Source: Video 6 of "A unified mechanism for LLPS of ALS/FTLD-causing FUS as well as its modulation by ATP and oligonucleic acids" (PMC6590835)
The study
The authors use NMR and differential interference contrast (DIC) microscopy on purified, tag-free recombinant FUS (526 residues) and pieces of it, to ask what drives its phase separation and how ATP, related small molecules and short nucleic acids (one RNA, two single-stranded DNAs) affect it.

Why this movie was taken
It is one of a set of DIC movies of full-length FUS alone or mixed with a nucleic acid at different molar ratios. Here FUS is mixed with T24, a 24-mer of thymidines chosen as a single-stranded DNA not expected to fold, at 1:1 (FUS:T24). No cells are present: this is a protein solution, 20 µM FUS in 5 mM sodium phosphate, pH 6.0, with 1 mM MgCl2 (ZnCl2 also added), at 25 °C. There is no fluorescent label; grey-level shading comes from DIC optics. Single panel, with black borders at the sides. Frame interval and scale are not given.

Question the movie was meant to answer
With T24 at this ratio, are droplets present in the solution, and if so, how many, how large and how do they behave?

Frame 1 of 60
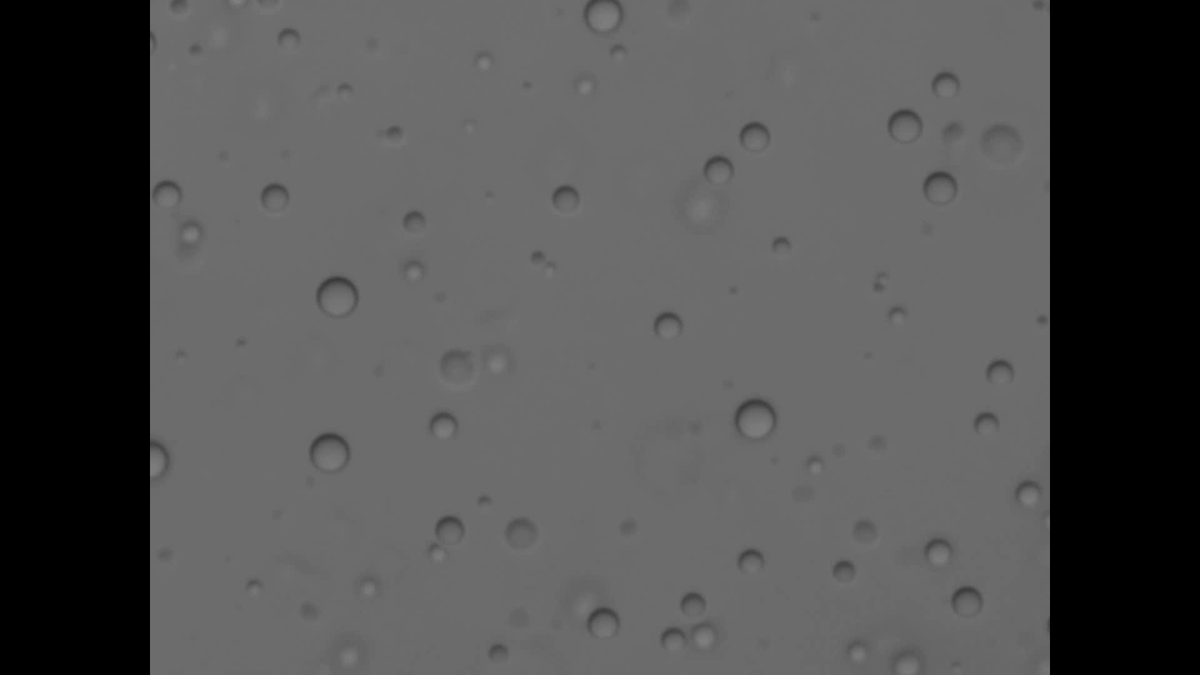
FUS has demixed here into a protein-rich liquid phase within a dilute solution: dozens of separate, smooth, round droplets are present with T24 at 1:1. Their circular outlines suggest that surface tension dominates, as in a liquid, with no fibrous or branched aggregates visible. Sizes range from barely resolved specks to a few large droplets, as expected if droplets nucleate at different times and grow by taking up protein or fusing, though one frame cannot show which. Sharp and blurred droplets coexist, so they are spread through the depth of the sample.

FUS joins a tyrosine-rich, prion-like N-terminal region to arginine-rich RGG segments, an RNA-recognition motif and a zinc finger, which needs the added zinc to fold. In other work, many weak contacts, notably between tyrosine and arginine, hold FUS condensates together. T24 is a flexible polyanion that can bind several cationic sites at once. At low ratios such a chain could bridge FUS molecules; in excess it could occupy those sites and dissolve droplets.

The movie tests where 1:1 falls between those outcomes. Droplets clearly persist or form, but whether T24 promoted or reduced them needs the FUS-alone and other-ratio movies. Without a label, DIC cannot show whether T24 is inside them.

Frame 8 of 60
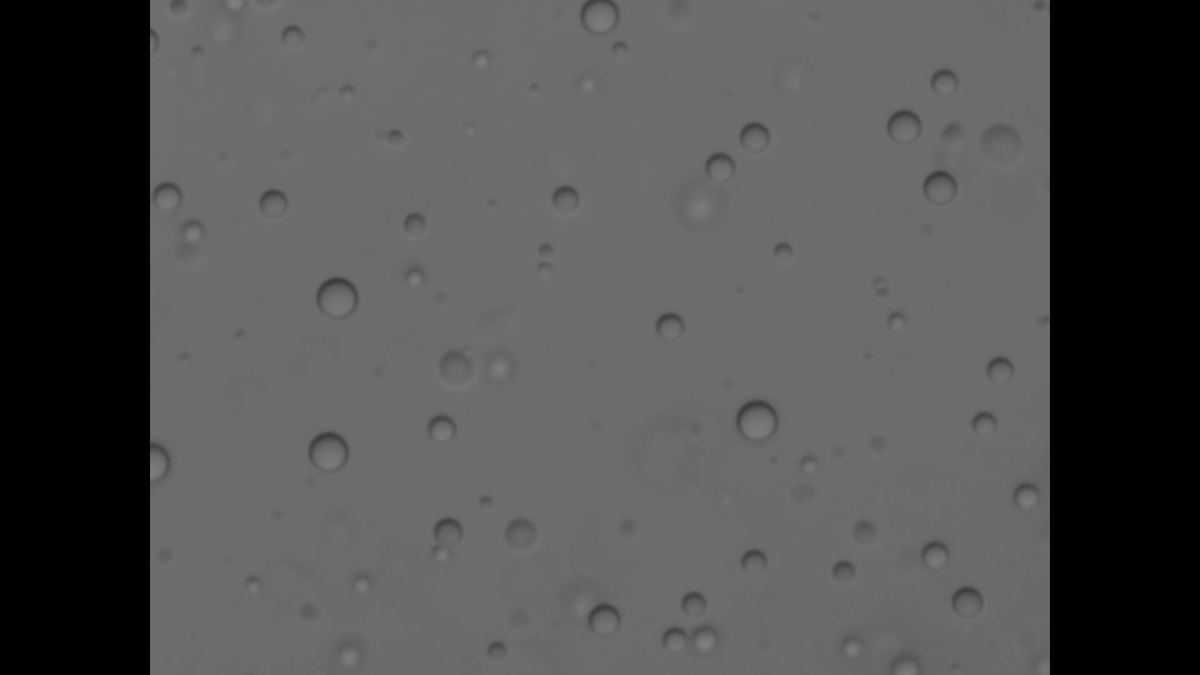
The FUS droplets neither grow, dissolve nor fuse visibly over this interval. The same droplets persist at about the same sizes, so the condensed phase is either close to balance with the dilute solution or exchanging protein too slowly for net growth to show.

What changes is position. Many droplets shift slightly in unrelated directions, and two close pairs of small droplets reorient without merging, which fits Brownian motion rather than bulk flow. Small droplets tend to wander more, as expected from their lower drag. Several mid-sized and blurred droplets hardly move, probably because they rest on or stick to a chamber surface.

Neighbours that overlap in projection often differ in focus, so they may lie at different depths and never touch. Their failure to fuse is therefore not evidence that the condensate has hardened, and the round outlines alone cannot prove it remains fluid. At 1:1, T24 is at least compatible with droplets that last through this interval.

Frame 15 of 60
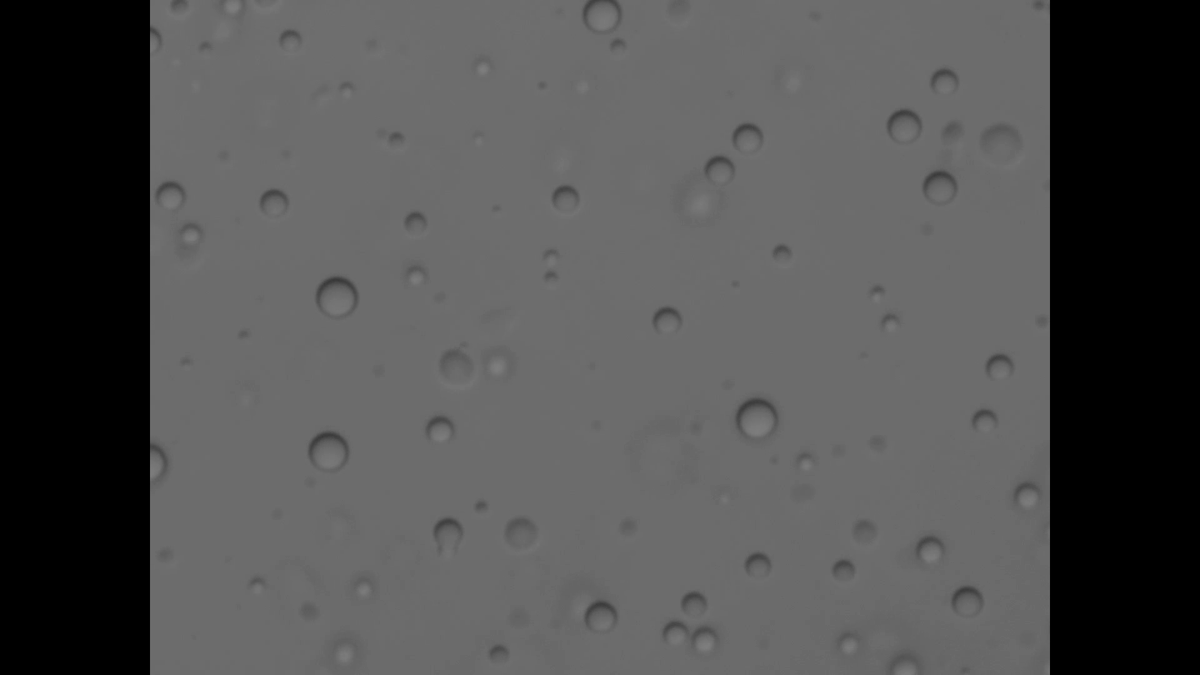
FUS droplets now appear to join: a mid-sized droplet and its small lower neighbour become continuous at frame 15, the first direct hint in this movie that the condensed phase is still liquid. Through frame 14 the neighbour keeps its own rim below the larger droplet; one frame later that rim has opened and the two share a keyhole outline, as when a liquid bridge widens between touching drops. Overlap at different depths could look similar; later rounding would tell.

The tiny close pair noted earlier also comes together, from two bodies at frame 11 to one compact outline from frame 12 on. Its members differed in focus as they approached, and they are too small to show a neck, so one sliding beneath the other is at least as likely as fusion.

Elsewhere droplets persist at similar sizes and jiggle independently. The other small pair remains separate while its members change focus, so they are moving in depth. At 1:1, T24 therefore seems to leave FUS condensates fluid enough to merge, with contact probably limiting fusion.

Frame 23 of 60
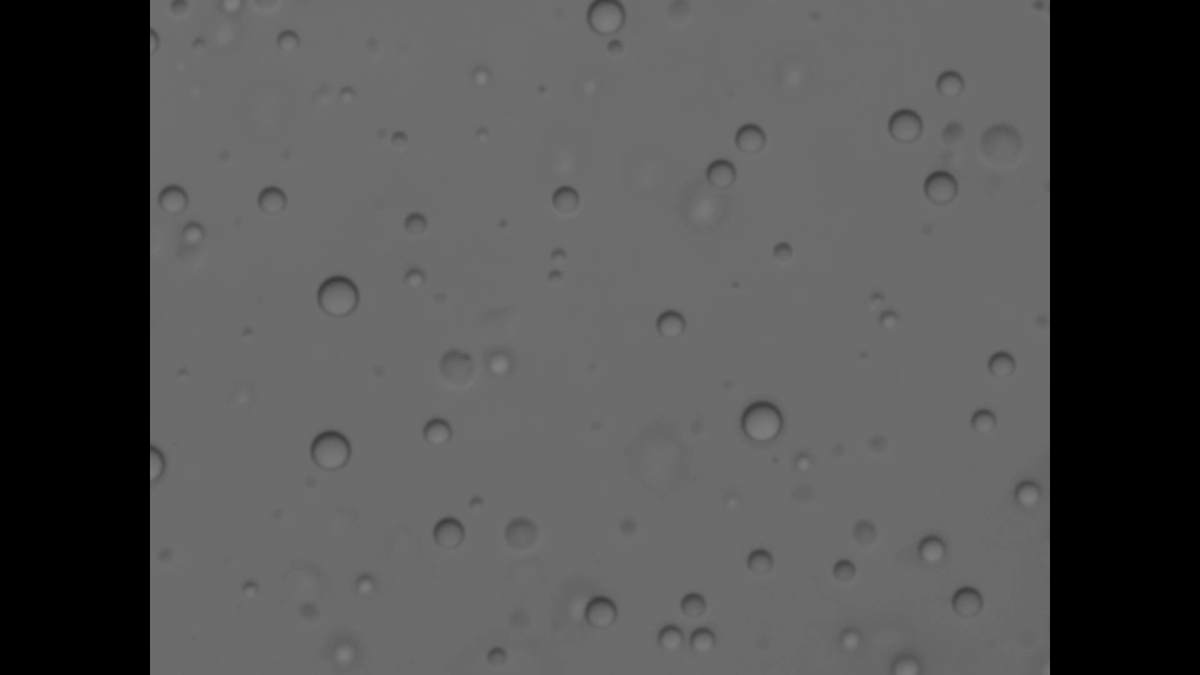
FUS droplets do coalesce at 1:1 T24: the keyhole candidate has resolved into one round droplet. The joint body is still about 1.15 times as long as wide at frame 16, nearly as wide as long by frames 17–18, and has a closed circular rim by frame 20. The product stays about 5% wider than the original mid-sized droplet, as expected because adding a small volume barely changes the radius, and no small droplet reappears beside it. This strengthens fusion over the overlap explanation, although slippage in depth is not fully excluded.

Surface tension probably drove the neck to widen and the small droplet to drain into its partner, with the weak FUS–FUS and FUS–T24 contacts inside breaking and re-forming fast enough to let the material flow. Without a frame interval, the relaxation gives no viscosity.

The tiny pair behaves differently. Its compact outline lengthens at frames 17–19, and by frame 23 a dark and a bright body lie offset again, so its members probably only overlapped in depth. Two nearly touching droplets in the lower cluster drift slightly apart, so proximity alone does not ensure fusion. Other droplets show no clear growth or dissolution.

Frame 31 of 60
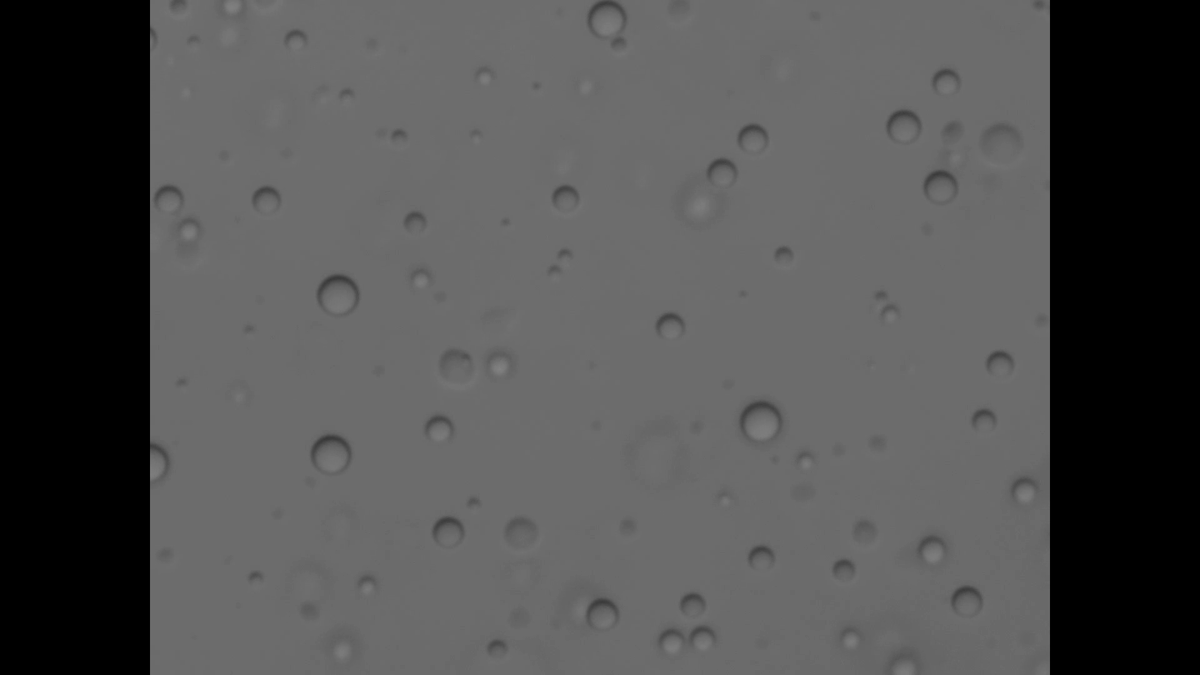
FUS droplets spend this interval diffusing and approaching one another, with no new fusion I can identify. The large droplet at the upper edge and its small neighbour close most of their gap and now almost touch, but their outlines remain distinct. Two pairs of small droplets also draw closer, one of them turning as it does so, and neither merges. Closeness in projection may still hide a difference in depth, and a thin film of solution must drain before two liquid surfaces can join, so these delays do not show that the condensate is resisting fusion.

Neighbouring droplets move in different directions, which argues against a steady field-wide flow. A faint droplet becomes visible among the upper-right group, more probably drifting into focus than newly nucleated.

Small droplets persist beside large ones without visible shrinkage, so any Ostwald ripening (FUS moving through solution from small to large droplets) is too slow to detect here.

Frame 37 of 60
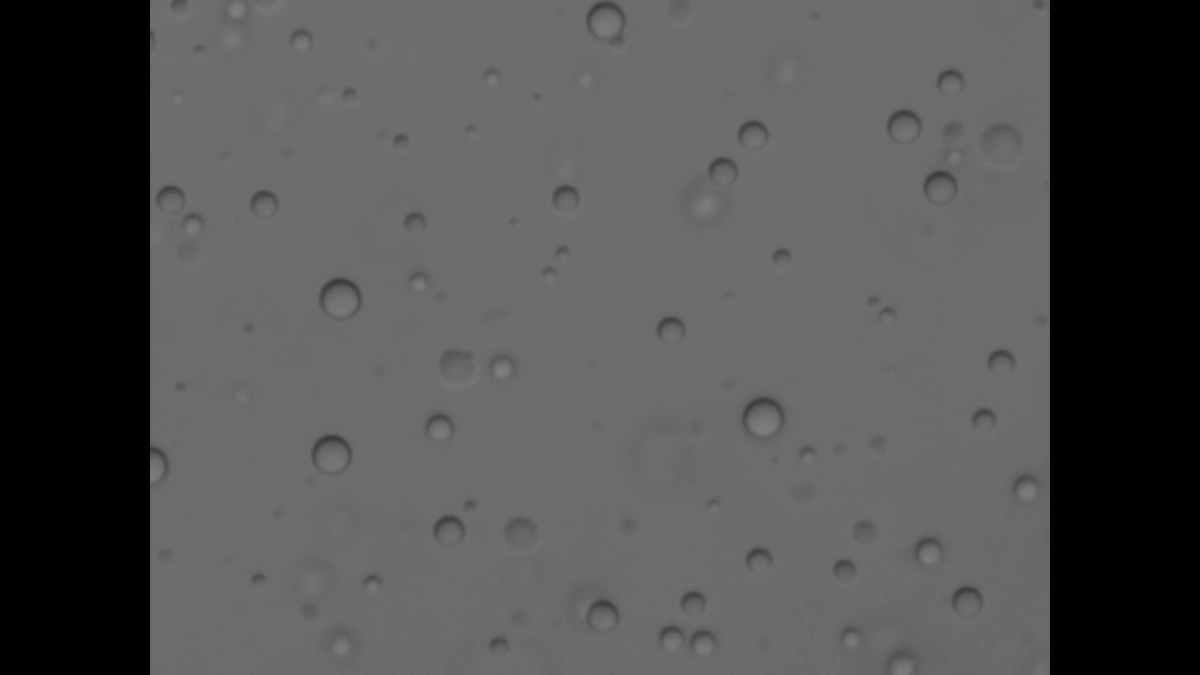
FUS droplets remain stable and mobile, and one pair now appears to be at the point of contact. The small droplet beside the large one at the upper edge has closed the remaining gap, and its outline now overlaps the large droplet's rim. It still protrudes, so this is touching or overlap at different depths rather than completed fusion; rounding of the joint outline would be needed to call it coalescence.

Other pairs show that approach is reversible. The small central pair that had drawn together separates again, while the small pair to its right turns but stays close and unmerged. Such wandering is expected of Brownian particles without a strong long-range attraction, and it suggests these neighbours never formed a liquid bridge.

Several defocused droplets stay fixed while small ones around them move, strengthening the idea that some rest on a chamber surface. No droplet visibly grows or dissolves, so at 1:1 T24 the condensed phase persists.

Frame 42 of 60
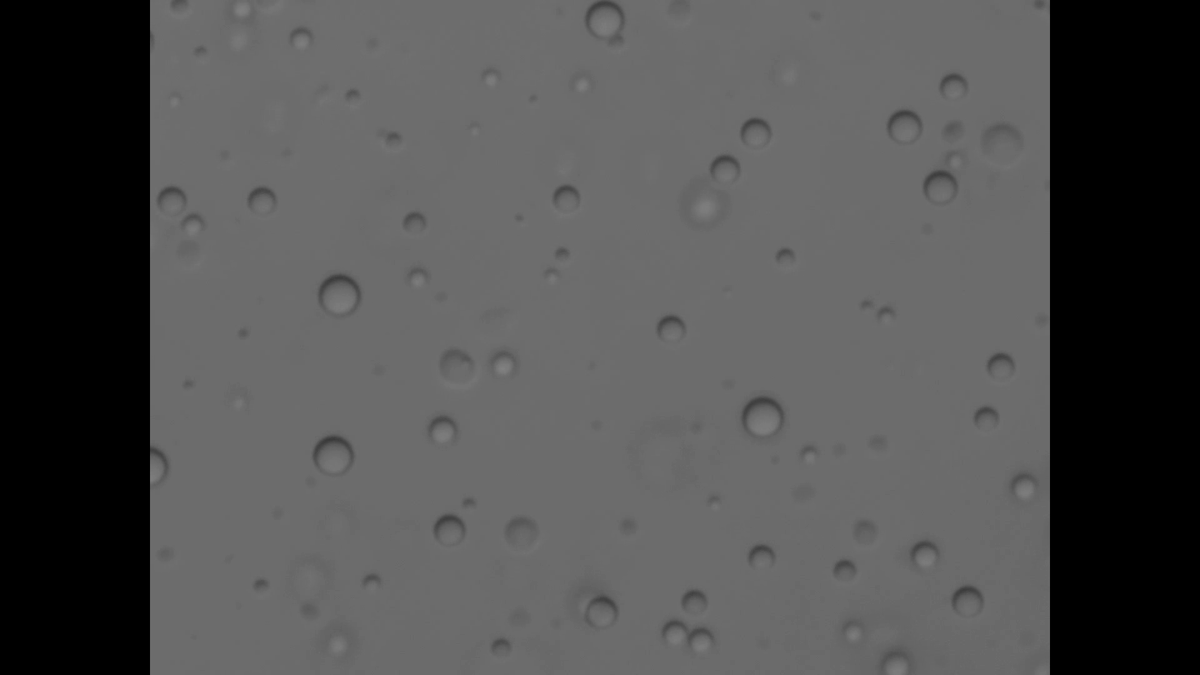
FUS droplets continue to diffuse, and no fusion is completed in this interval. The small droplet at the rim of the large upper-edge droplet still protrudes at frame 42, although the earlier keyhole pair rounded up within about three frames of joining. If the condensate flows as readily here, the two have probably not formed a liquid bridge: they may overlap at different depths or be separated by a thin film of solution. Slower relaxation of a genuine contact is less likely, but not excluded.

The two similar droplets in the lower cluster, which had drifted apart earlier, now move together until their edges meet in projection. Both keep complete round outlines, so this is an encounter rather than coalescence. A tiny pair in the upper left also draws together, its members still unequal in focus: the faint one stays put while the sharper one wanders toward it. The small droplet that drifted into view in the upper-right group nears a mid-sized neighbour without touching its rim cleanly in focus.

Droplet sizes otherwise hold steady, so the condensed phase at 1:1 T24 shows no detectable net dissolution or growth.

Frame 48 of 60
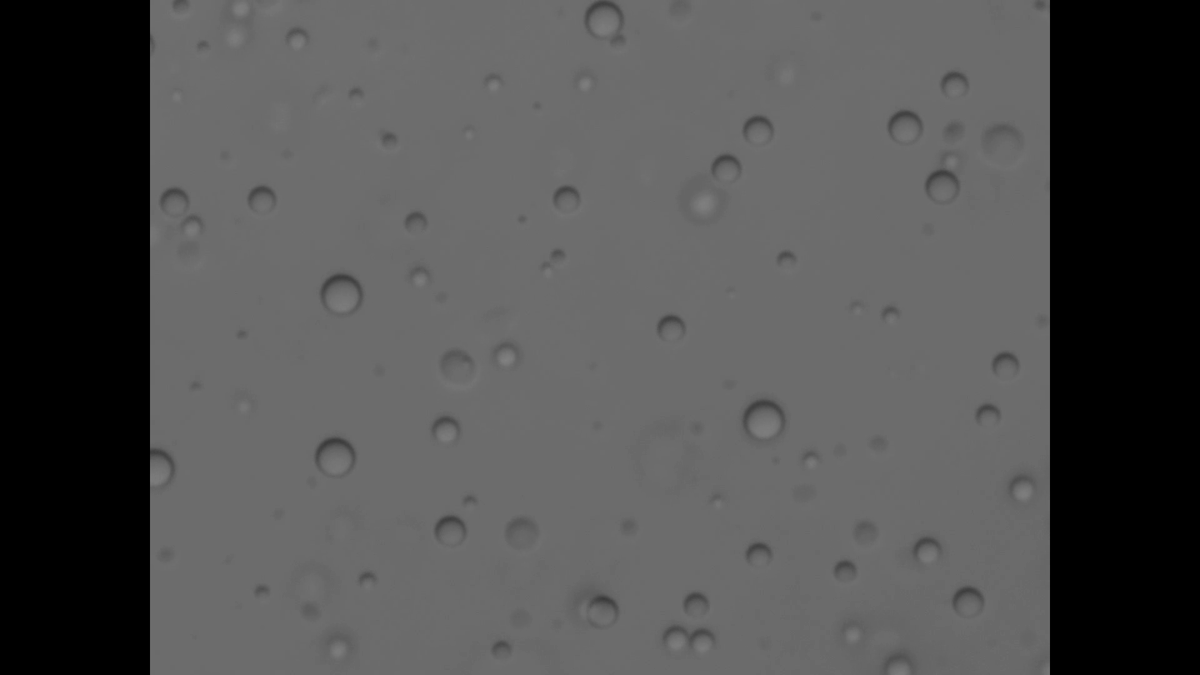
FUS droplets keep meeting and parting by diffusion, and none clearly completes fusion here. The similar pair in the lower cluster stays edge to edge and turns slightly while both members remain round, so this contact, or overlap in depth, has lasted several frames without an obvious liquid bridge. The small droplet at the large upper-edge droplet's rim also still protrudes. Together with the earlier rapid rounding, these lingering pairs suggest that thinning of the solution film, or a true meeting in depth, limits merging, though a charged T24-bearing surface that repels neighbours is possible and cannot be tested here.

The tiny upper-left pair now overlaps almost into one body with a slight bump, a candidate fusion that needs later rounding to confirm. By contrast, the small right-hand pair separates as one member fades, probably by moving in depth rather than dissolving, while the small central pair approaches again.

Sizes and numbers otherwise hold, so the condensed phase persists.

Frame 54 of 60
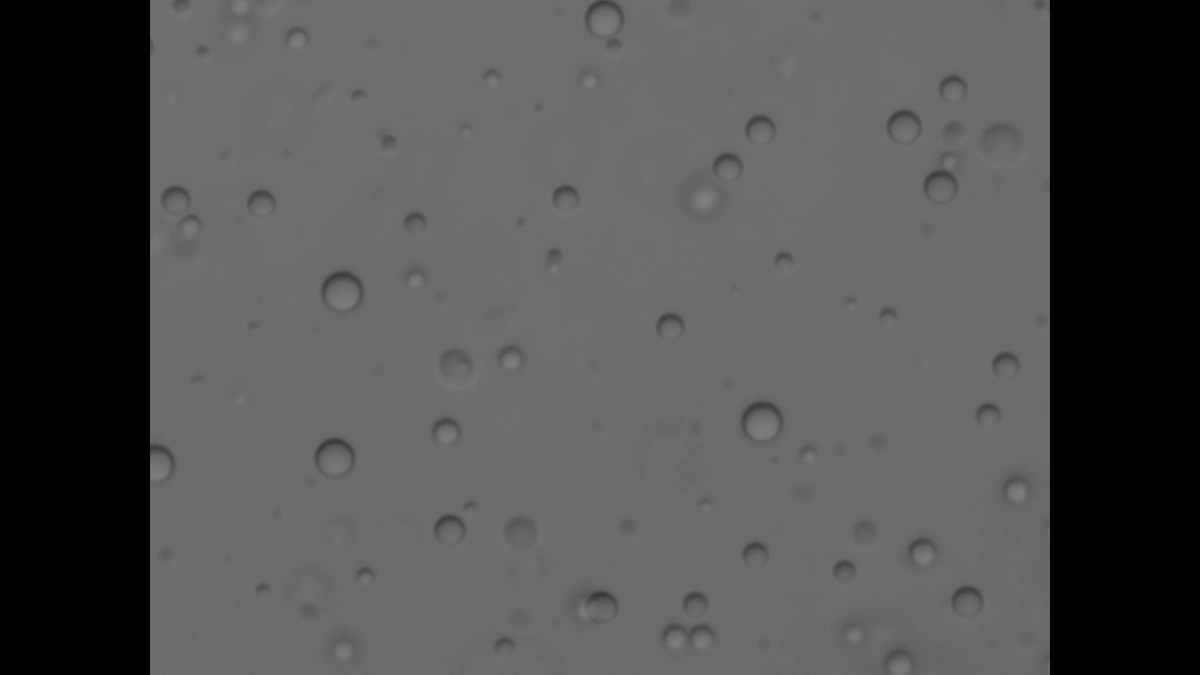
FUS droplets still meet and part by diffusion, and this interval weakens two fusion candidates. The small droplet at the rim of the large upper-edge droplet slides around it and moves slightly outward, now reading as a separate body. A liquid bridge would have pulled it in, so the two were probably overlapping in depth or separated by solution. The tiny upper-left pair has not rounded: a small bump still projects at frame 54, more distinctly than at frame 48, so coalescence is not supported there.

The small central pair turns and closes until its members appear to touch, but both remain distinguishable. The similar pair in the lower cluster stays edge to edge with both members round. Such long-lived proximity without fusion fits a depth offset or a slow-draining film, although surface charge or local stiffening cannot be excluded.

Other droplets hold their sizes, so the condensed phase at 1:1 T24 persists with fusion rare.

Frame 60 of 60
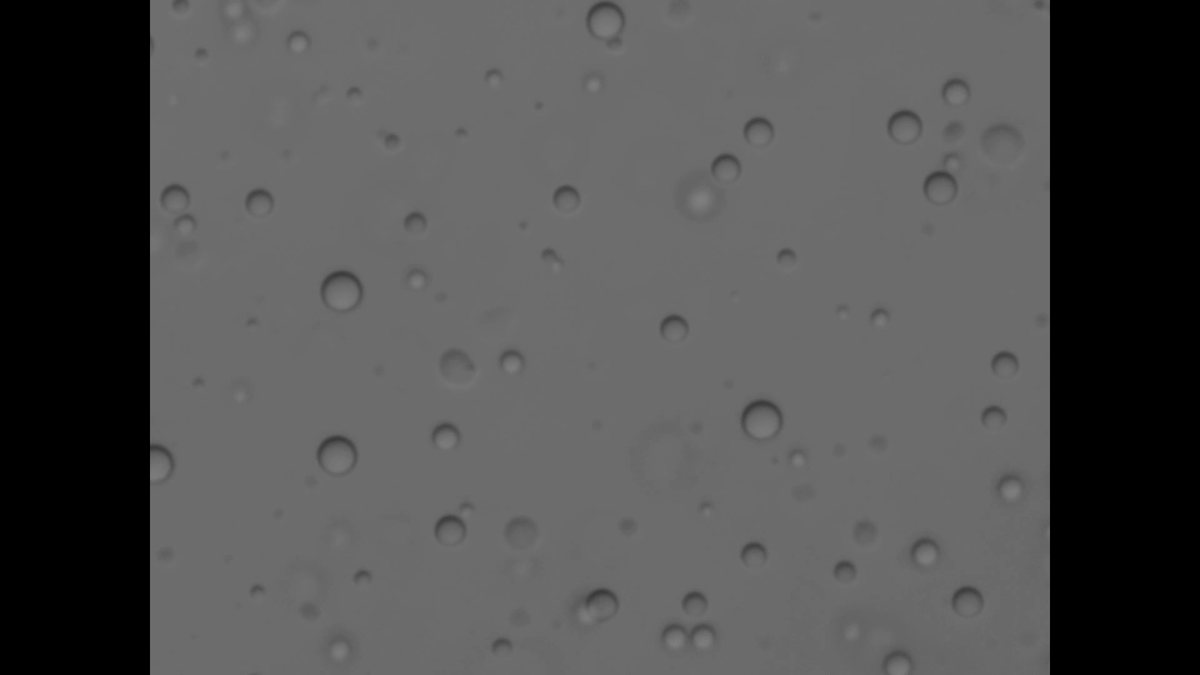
FUS droplets end the movie still condensed and diffusing, with no fusion completed in this interval. The tiny upper-left pair, nearly one body at frame 48, now separates further into two, so its members had overlapped or lain close without coalescing. The small central pair closes into almost one outline at frames 56–58, then draws out again as it turns. The small droplet beside the large upper-edge one drifts back over its rim but stays distinct. Another small droplet closes on the round product of the keyhole fusion without merging.

This reversibility fits Brownian motion at different depths. One contact stays open: near the lower edge, a mid-sized droplet and a blurred neighbour it has long overlapped form a two-lobed outline as the neighbour sharpens. This could be early fusion or overlap in depth, and the movie ends before rounding could tell. The keyhole droplet's lasting rounding remains the best evidence of fluidity.

At 1:1, T24 therefore leaves many droplets of mixed size, with no detectable net growth or dissolution. Probably T24 bridges some FUS molecules without saturating their cationic sites, which fits the fewer, mostly smaller droplets in the FUS-alone movie and the mere specks at 1:5, although those fields may differ in scale and focus.

